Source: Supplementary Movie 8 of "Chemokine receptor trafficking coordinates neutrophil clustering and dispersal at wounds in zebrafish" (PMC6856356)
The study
The authors wound the fins of living, anaesthetised zebrafish larvae, film the neutrophils, and test what two chemokine receptors, Cxcr1 and Cxcr2, do in their migration.

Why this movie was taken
It compares larvae with and without each receptor. All larvae are Tg(mpx:GFP)i114, with GFP (shown in gray) marking neutrophils, cut in the ventral fin with a scalpel blade at 3 days post fertilization. Four panels, left to right: wild type; cxcr1-/- (Cxcr1 KO); cxcr2-/- (Cxcr2 KO); cxcr1-/- injected with a cxcr2 morpholino (Cxcr1 KO + Cxcr2 MO), used because the two genes are neighbours on one chromosome and double knockouts could not be bred. Drawn lines outline the caudal hematopoietic tissue (CHT), a site of neutrophil production, and the ventral fin (VF); WOUND labels the cut. Spinning-disc confocal imaging; one frame every 30 s, starting within 15 min after wounding and lasting about 2 h; no printed clock. Scale bar 50 µm.

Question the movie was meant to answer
How do neutrophils move and distribute around the wound over time, and does this differ when Cxcr1, Cxcr2 or both are disrupted?

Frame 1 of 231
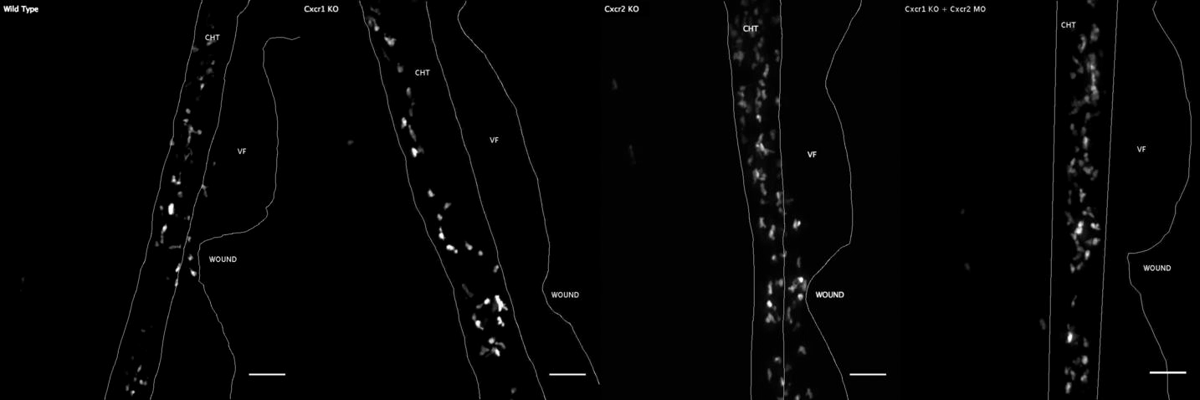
Neutrophils made and stored in the caudal hematopoietic tissue are the zebrafish larva's nearest reserve against a ventral fin cut. In other work, damaged tissue releases cues, including Cxcl8-family chemokines, and neutrophils read them through the G protein-coupled receptors Cxcr1 and Cxcr2, polarise, crawl out of the CHT into the fin fold and often cluster at the wound. Later they may disperse again. Mobilising from the CHT, homing, clustering and leaving are separable steps, so removing one receptor or both can show which step each supports.

Within about 15 minutes of the cut, most mpx:GFP neutrophils in all four larvae still lie within the CHT, so the response is at its start. It has already begun in the wild type, where a few cells sit at the CHT border and just beyond it beside the wound, and in the Cxcr2 knockout, where a small group has reached the fin next to the cut. The Cxcr1 knockout and the double-deficient larva have essentially empty fins. In the Cxcr1 knockout, some neutrophils near wound level are elongated or branched, a shape that suggests motility but not direction. Reserve size and CHT-to-wound distance also differ between larvae, so these early differences cannot yet be assigned to the receptors.

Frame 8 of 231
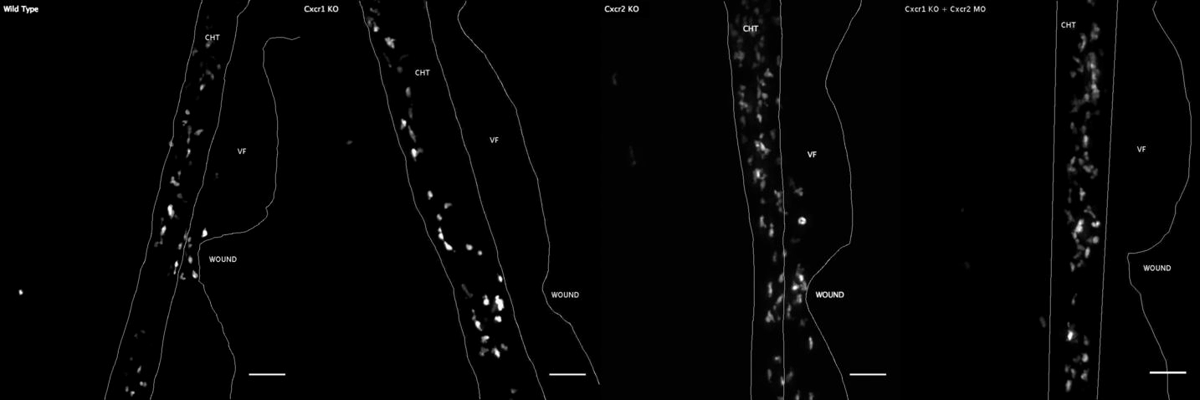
Wild-type neutrophils are now leaving the CHT and homing on the cut. One cell at the CHT border crosses into the fin within the first minute, stretches out as it crawls along the tissue, and reaches the wound margin after about 2.5 minutes. It covers roughly 60 µm, over 20 µm/min, then becomes compact and nearly stops. This fast, direct run followed by arrest suggests guidance by a local wound cue, though one track cannot identify the cue or the receptor. Other cells are gathering between the CHT border and the cut.

In the Cxcr2 knockout, neutrophils shuffle beside the wound but remain grouped there, while one farther along the fin rounds up without approaching it, so being in the fin does not ensure homing. Cxcr1-knockout neutrophils shift and change shape near wound level but none enter the fin. They can therefore move; exit is what has not yet occurred. The double-deficient larva shows only small shifts within the CHT.

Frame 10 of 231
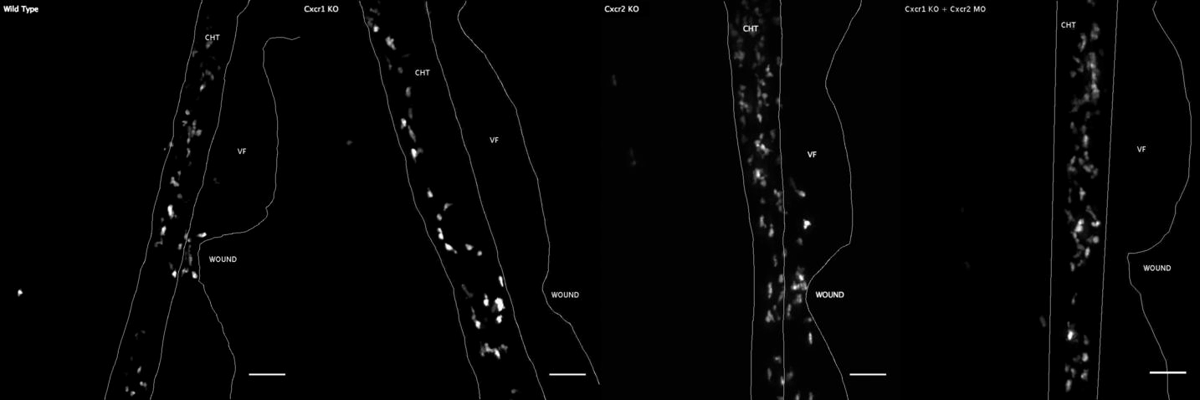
Neutrophils already in the fin are changing polarity faster than they change place. In the Cxcr2 knockout, the cell that had rounded up farther along the fin has reshaped into a compact, angular body and shifted several micrometres, partly toward the wound, while the neutrophil behind it has stretched out. The rounding I noted earlier was therefore a pause, not a failure to respond. Repolarising probably means actin-driven protrusion has resumed at one side, and it shows that a neutrophil lacking Cxcr2 can still do this. One minute is too short to call it homing.

The wild-type cell that ran to the cut stays there but spreads from compact to elongated, so it remains active after arrest. Neighbours near the CHT border shift by about 10 µm.

In the Cxcr1 knockout, a neutrophil at the CHT border lengthens along it without crossing, so motility still precedes any exit. The double-deficient larva is essentially unchanged.

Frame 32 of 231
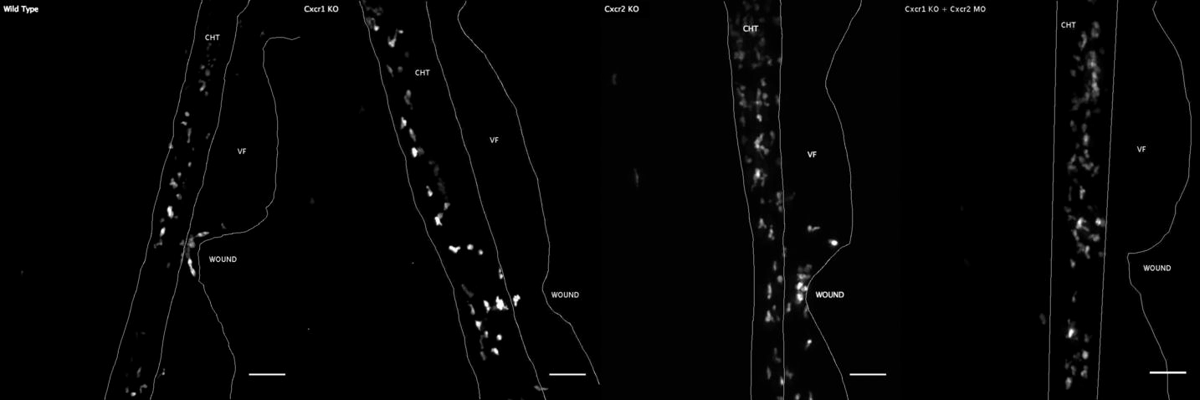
Homing now resumes in the Cxcr2 knockout, and the first Cxcr1-knockout neutrophil leaves the CHT. The Cxcr2-deficient cell that had paused in the fin crawls about 45 µm in 5-6 minutes to the shoulder of the cut and stays there. A second cell moves up behind it, and the group at the wound packs closer to the margin. So Cxcr2 is not strictly required for approach, arrest or early clustering, and the pause was only a delay.

In the Cxcr1 knockout, a neutrophil detaches from beside the bright group, stretches, and takes about 5 minutes to reach the CHT border. It crosses, then creeps along the outside, covering only 3-4 µm/min and ending roughly 35 µm short of the wound. Exit is therefore possible without Cxcr1, but this cell shows no fast, direct run; weak guidance or the larger distance to the cut could explain that.

Wild-type neutrophils now line the wound margin in a tight, elongated cluster. Double-deficient neutrophils remain in the CHT.

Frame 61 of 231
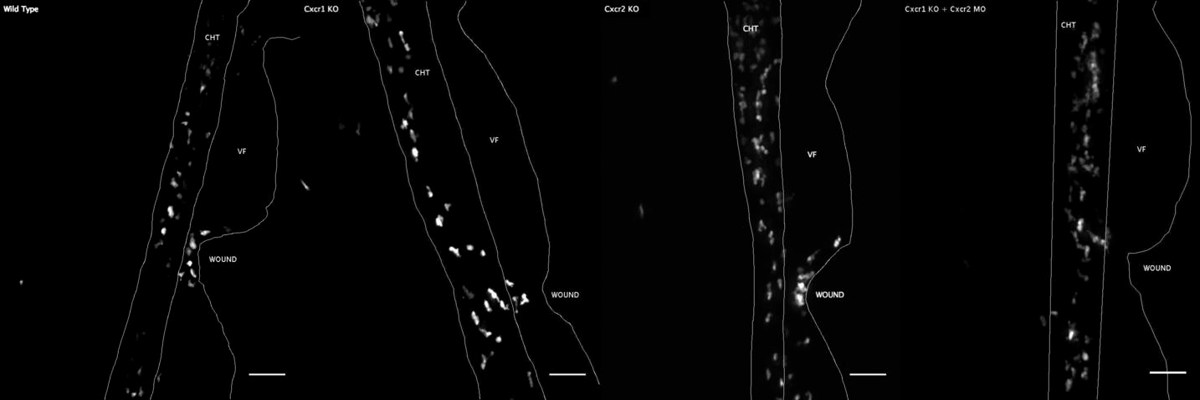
Recruitment in the Cxcr1 knockout is slowly gathering, while the wild-type cluster begins to loosen. The first escaped Cxcr1-deficient neutrophil creeps about 20 µm nearer the cut in 7-8 minutes, stalls roughly 15 µm short of the margin, then drifts back several micrometres. Behind it, a second cell moves from the bright group to the CHT border and stretches into the fin, a third straddles the border, and the group separates into elongated cells. Exit without Cxcr1 is thus repeated, but arrival is not; probably these cells sense a cue yet follow it with poor speed or persistence.

Wild-type neutrophils spread from their tight row into separate, rounder cells, some nearer the CHT border. This could be early dispersal or only reshuffling.

In the Cxcr2 knockout, the second cell in the fin catches up with the one at the wound shoulder, touches it, then turns away and crawls along the margin toward the main cluster, which stays compact. In the double-deficient larva, a faint neutrophil at wound level slips across the CHT border 21-26 minutes into filming, while brighter ones stretch up to it. Exit is therefore slow rather than abolished here, through other cues or residual Cxcr2 after incomplete knockdown.

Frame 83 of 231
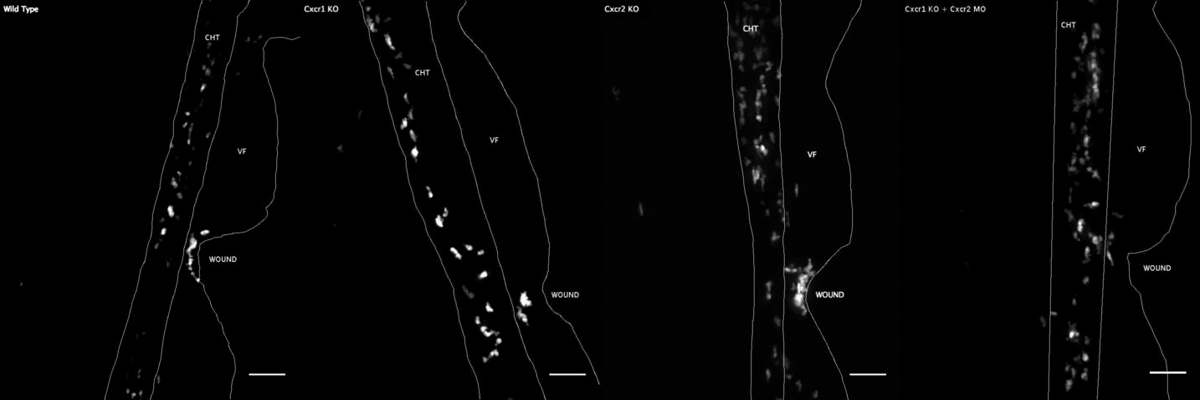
Neutrophils cluster again in the wild type, and more double-deficient cells leave the CHT. The wild-type cells rejoin into a tight line along the wound margin, so the loosening I noted earlier was reshuffling, not dispersal.

In the Cxcr1 knockout, the lead cell nears the cut, then turns back as others exit. A further cell crosses the border farther along and crawls roughly 50 µm in 5-6 minutes, apparently joining them. They gather about 20 µm short of the margin. These cells can thus move faster and cluster without Cxcr1; the group may now be attracting its own members, perhaps through neutrophil-derived signals, but reaching the wound remains incomplete.

The Cxcr2-deficient cell at the wound shoulder moves back along the margin toward the main group, which enlarges as several cells cross from the CHT beside it. The CHT signal next to the wound falls by about a quarter in these 11 minutes, so this is a wave of recruitment without Cxcr2.

A bright, elongated double-deficient neutrophil and two or three dimmer ones now lie just beyond the CHT, the nearest about 20 µm from the cut. Exit goes on in this larva, but slowly and in few cells.

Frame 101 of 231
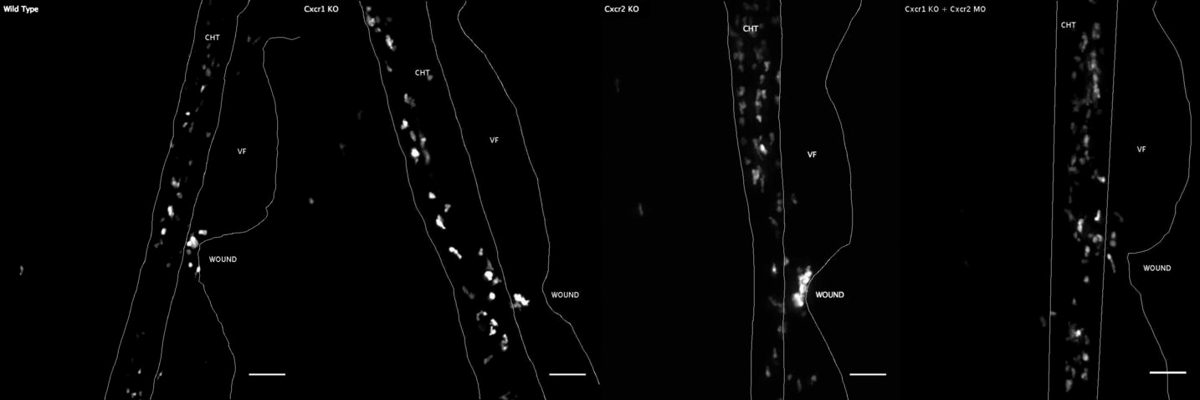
Clustering and homing are separating in the Cxcr1 knockout. Its neutrophils in the fin break into single, branched cells within about 1.5 minutes, then draw together again by 9 minutes, without closing the gap to the margin. One cell leaves this group and crawls back to the CHT border, apparently just inside it, covering roughly 50 µm in 6 minutes. These neutrophils can therefore move steadily, so slow motility alone does not explain incomplete arrival; probably wound guidance or retention is weak, although mutual attraction persists.

In the wild type, the line along the cut splits into a compact knot at its CHT-side corner and a few separate cells. Having loosened and rejoined before, this may be reshuffling again or the start of resolution.

Cxcr2-deficient neutrophils do the opposite, packing into a denser, brighter mass on the margin as the strand reaching toward the CHT disappears. Persistent clustering thus does not need Cxcr2, and Cxcr2 may normally favour dispersal.

The few double-deficient neutrophils outside the CHT only creep, still short of the cut.

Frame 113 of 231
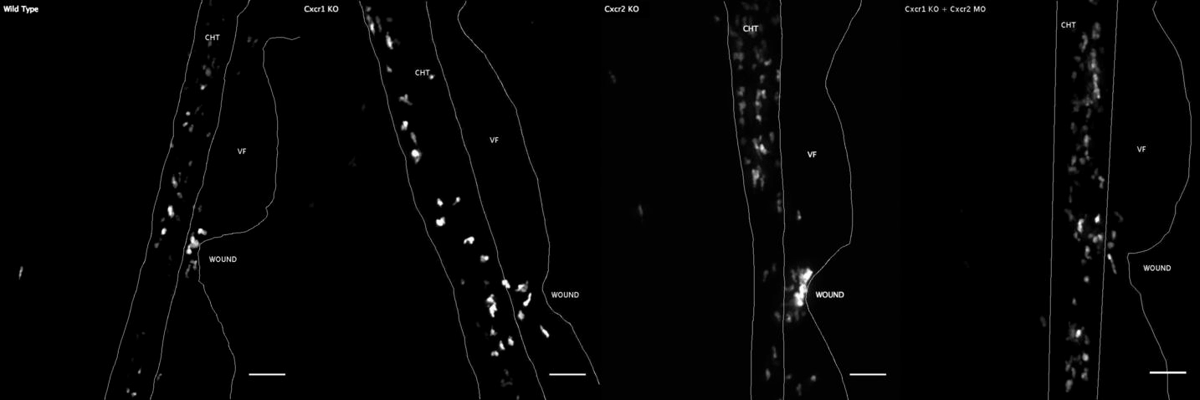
Cxcr1-deficient neutrophils in the fin disperse again rather than hold a cluster, even as their number grows. The group stretches parallel to the cut, then breaks within about 3 minutes into several branched single cells, while others move up to the CHT border and at least one appears to cross. One cell crawls about 50 µm in 6 minutes along the fin past the cut, not into its margin, and the nearest of the others stay roughly 20 µm short. Exit and speed are therefore adequate here; stable guidance or retention still looks deficient, and attraction between these cells is evidently only transient.

Recruitment without Cxcr2, by contrast, plainly continues. Within about 5 minutes several faint neutrophils cross the CHT border at both ends of the mass and press up against it, while another, farther along the fin, moves about 25 µm toward it, then pauses. The mass itself stays on the margin.

Wild-type neutrophils draw out from their knot into a short strand at the same corner, which again favours reshuffling over resolution. Double-deficient cells outside the CHT barely move, making no clear progress toward the wound.

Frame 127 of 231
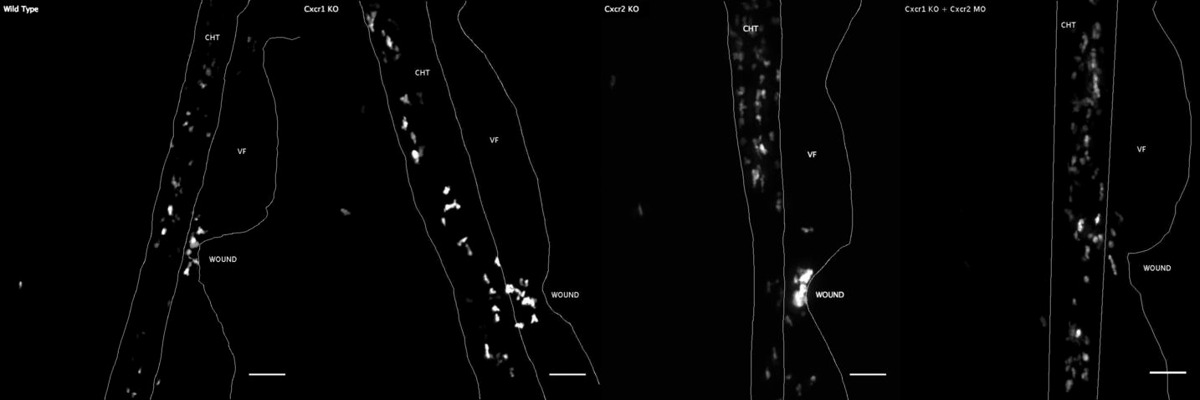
Cxcr1-deficient neutrophils cluster again and recall a stray cell, so their attraction to one another is recurrent but still does not carry them to the cut. The cell that had passed along the fin turns back within the first few minutes, crawls about 20 µm toward the others and then slows. Meanwhile a chain of cells forms from the CHT border into the fin and condenses by about 7 minutes. Its nearest members now come within roughly 12 µm of the margin, closer than before, yet do not settle on it. The bright group inside the CHT breaks up as cells reach or straddle the border, so mobilisation continues. Probably neutrophil-derived signals, read through other receptors, form these transient groups while anchoring at the wound stays weak.

Cxcr2-deficient cells tighten further on the margin, and the faint neutrophil in the fin advances about 20 µm toward them, supporting continued recruitment. In the wild type, the knot at the corner of the cut persists while the cells below it spread into a line, and a further neutrophil slips out along the CHT border and crawls about 20 µm toward the knot, so recruitment, not departure, is what shows. Double-deficient cells remain nearly stationary, so leaving the CHT has not led to homing.

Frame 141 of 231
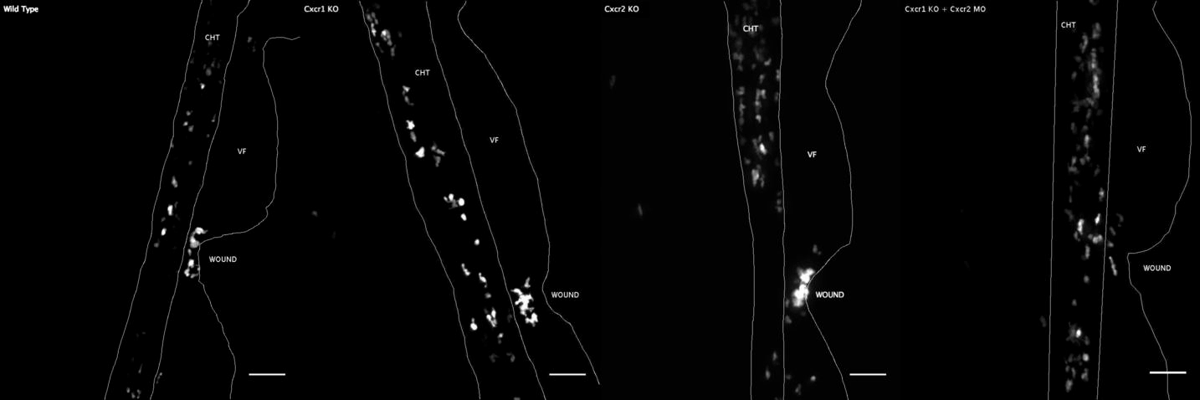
Cxcr1-deficient neutrophils now complete a condensation in the fin, drawing in the cells that were trailing at the CHT border. The loose chain contracts within about 2-3 minutes, reopens slightly, then by 7 minutes becomes one dense, branched group detached from the border. Its nearest cells still lie about 15 µm short of the cut, so the cells converge on one another more effectively than on the margin. Inside the CHT, one neutrophil crawls roughly 35 µm toward wound level and another about 20 µm, so mobilisation reaches farther along the tissue and some long-range cue probably still works without Cxcr1.

In the Cxcr2 knockout, the faint neutrophil in the fin pauses for about 3 minutes, then moves roughly 20 µm toward the persistent cluster and stops about 25 µm short of it. Stop-and-go approach therefore continues without Cxcr2, and no cell clearly leaves.

Wild-type neutrophils regroup into two small clumps at the wound, again favouring reshuffling. Double-deficient neutrophils outside the CHT stay in place; being elongated does not carry them to the cut.

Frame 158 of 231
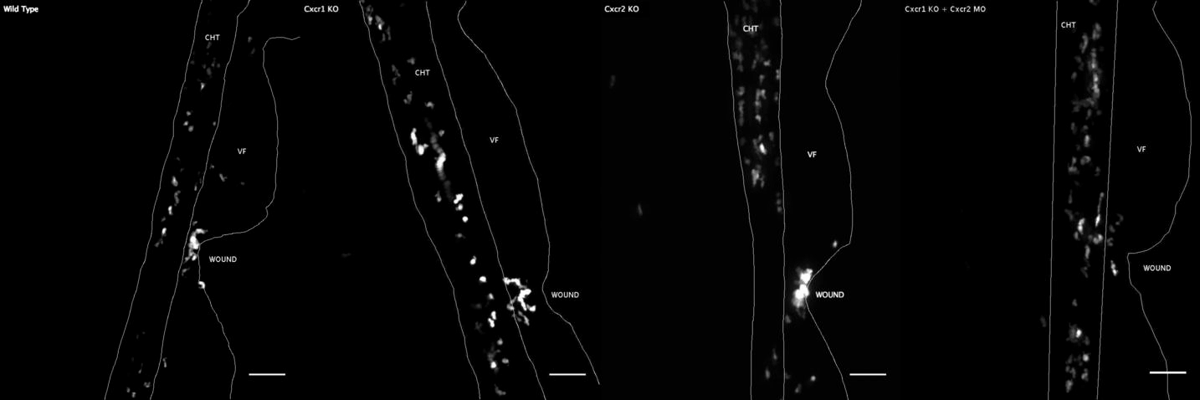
Cxcr1-deficient neutrophils loosen their group again without gaining the margin. Over about 8 minutes the dense cluster opens into a network of branched, touching cells, and some stretch back to the CHT border; the nearest still lie roughly 15 µm from the cut. Mutual attraction thus keeps cycling without anchoring. Inside this CHT, neutrophils round up in a loose file with little net advance. Several long, broken streaks flash along the tissue, each for a single 30-second frame; they are probably neutrophils carried by blood flow and smeared during acquisition, not crawling cells.

Wild-type neutrophils merge mostly into one clump, while one sits alone farther along the margin. Two or three faint cells emerge from the CHT into intact fin, roughly 55-85 µm from the wound, so mobilisation continues, though not clearly as homing.

The Cxcr2-deficient neutrophil that was approaching the mass turns away about 20 µm short of it, moves some 25 µm to the wound shoulder and rounds up, but the mass persists. Double-deficient cells only change shape near the border.

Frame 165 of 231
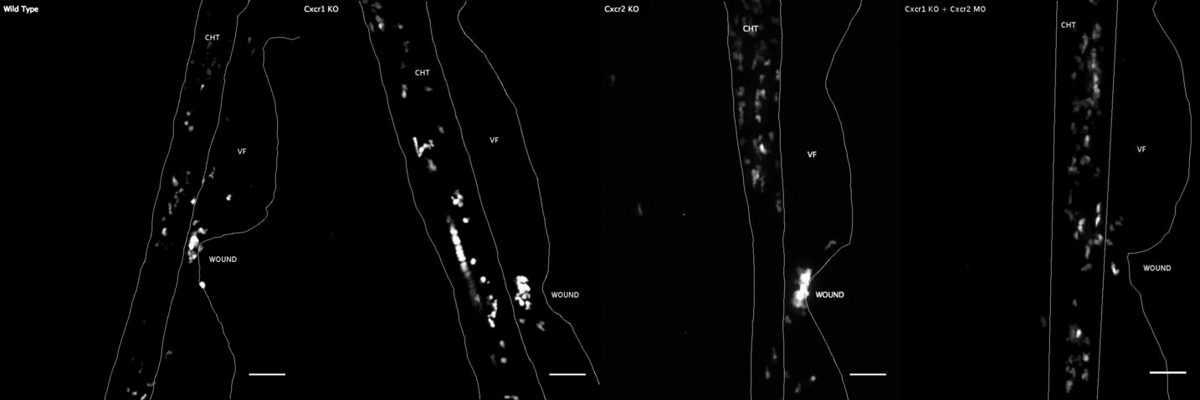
Cxcr1-deficient neutrophils draw their open network back into a compact group within about 3 minutes, pulling away from the CHT border, yet the nearest cells still lie roughly 20 µm short of the cut. The same cycle continues: these cells gather with one another but do not anchor at the margin. Inside this CHT, a beaded streak over 100 µm long appears in a single frame. It supports my earlier reading of a neutrophil carried in the blood, perhaps rolling along a vessel wall, with the beads probably marking its successive positions during one acquisition.

In the wild type, one of the neutrophils in intact fin moves about 25 µm toward the wound in 3-4 minutes and becomes compact. This now looks more like late homing, though it has not arrived, while the cluster holds at the cut.

The Cxcr2-deficient mass packs more tightly along the margin; its neighbour on the wound shoulder stretches out with little net movement. Double-deficient neutrophils show no clear advance.

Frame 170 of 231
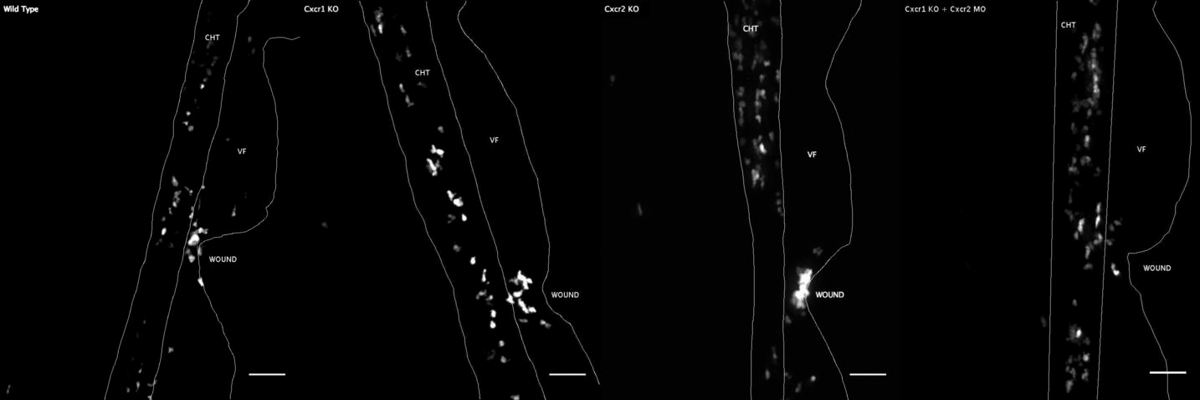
Cxcr1-deficient neutrophils open their fin cluster again, within about 2 minutes of its tightest point, into branched, partly touching cells whose nearest members remain about 15 µm from the cut. A further neutrophil emerges from the CHT beside them: it pulls away from its neighbours, crawls about 20 µm in 2 minutes, and pushes across the border to meet the loosening group. Local exit toward other neutrophils thus works without Cxcr1, although a wound cue acting along the same path could also explain it. The beaded streak is gone after 30 seconds, as expected for a cell carried in blood.

The Cxcr2-deficient neutrophil on the wound shoulder rounds up and moves about 15-20 µm back toward the mass, which stays on the margin, so cells that stray nearby can still be drawn back.

The wild-type neutrophil in intact fin dims and stretches but heads for the fin-side edge of the wound, closing its gap from about 45 to 23 µm in 2.5 minutes. This strengthens the reading of late homing, although it has not arrived. Double-deficient neutrophils do not advance clearly.

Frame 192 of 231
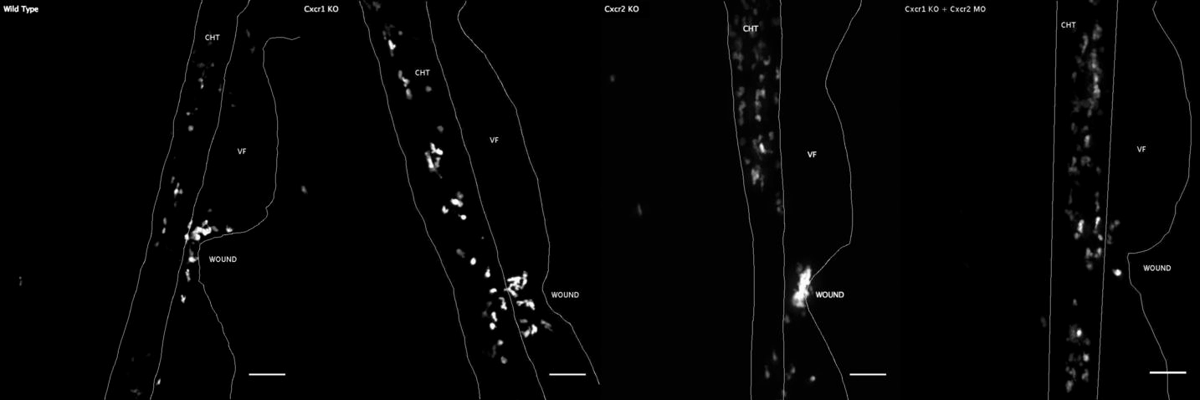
The wild type now receives a second wave of recruits. The neutrophil in the intact fin reaches the wound's fin-side margin in about 5 minutes, and a second one that leaves the CHT crawls about 55 µm to the same margin within 8 minutes. Others come down along the CHT border to the corner of the cut. Neutrophil area at the wound grows by about half and the cluster spreads along that margin, so late homing is clear and dispersal is not.

Two-way traffic across the CHT border accompanies the Cxcr1-deficient clustering cycle. Over 11 minutes the fin group draws to the border, re-forms as a chain along it, then breaks into branched cells. Around the fourth minute a dim neutrophil at the border slips from the fin back into the CHT. By 9 minutes branched cells gather just inside, and some reach the border again by the end. The cells are motile but none anchors, and the nearest remain about 15 µm from the cut, so a wound signal probably fails to outweigh local attraction.

The Cxcr2-deficient shoulder cell merges into the mass, which persists, within about 4 minutes. In the double-deficient larva, the cell nearest the wound rounds up about 10 µm short, after a slow creep, still without arriving.

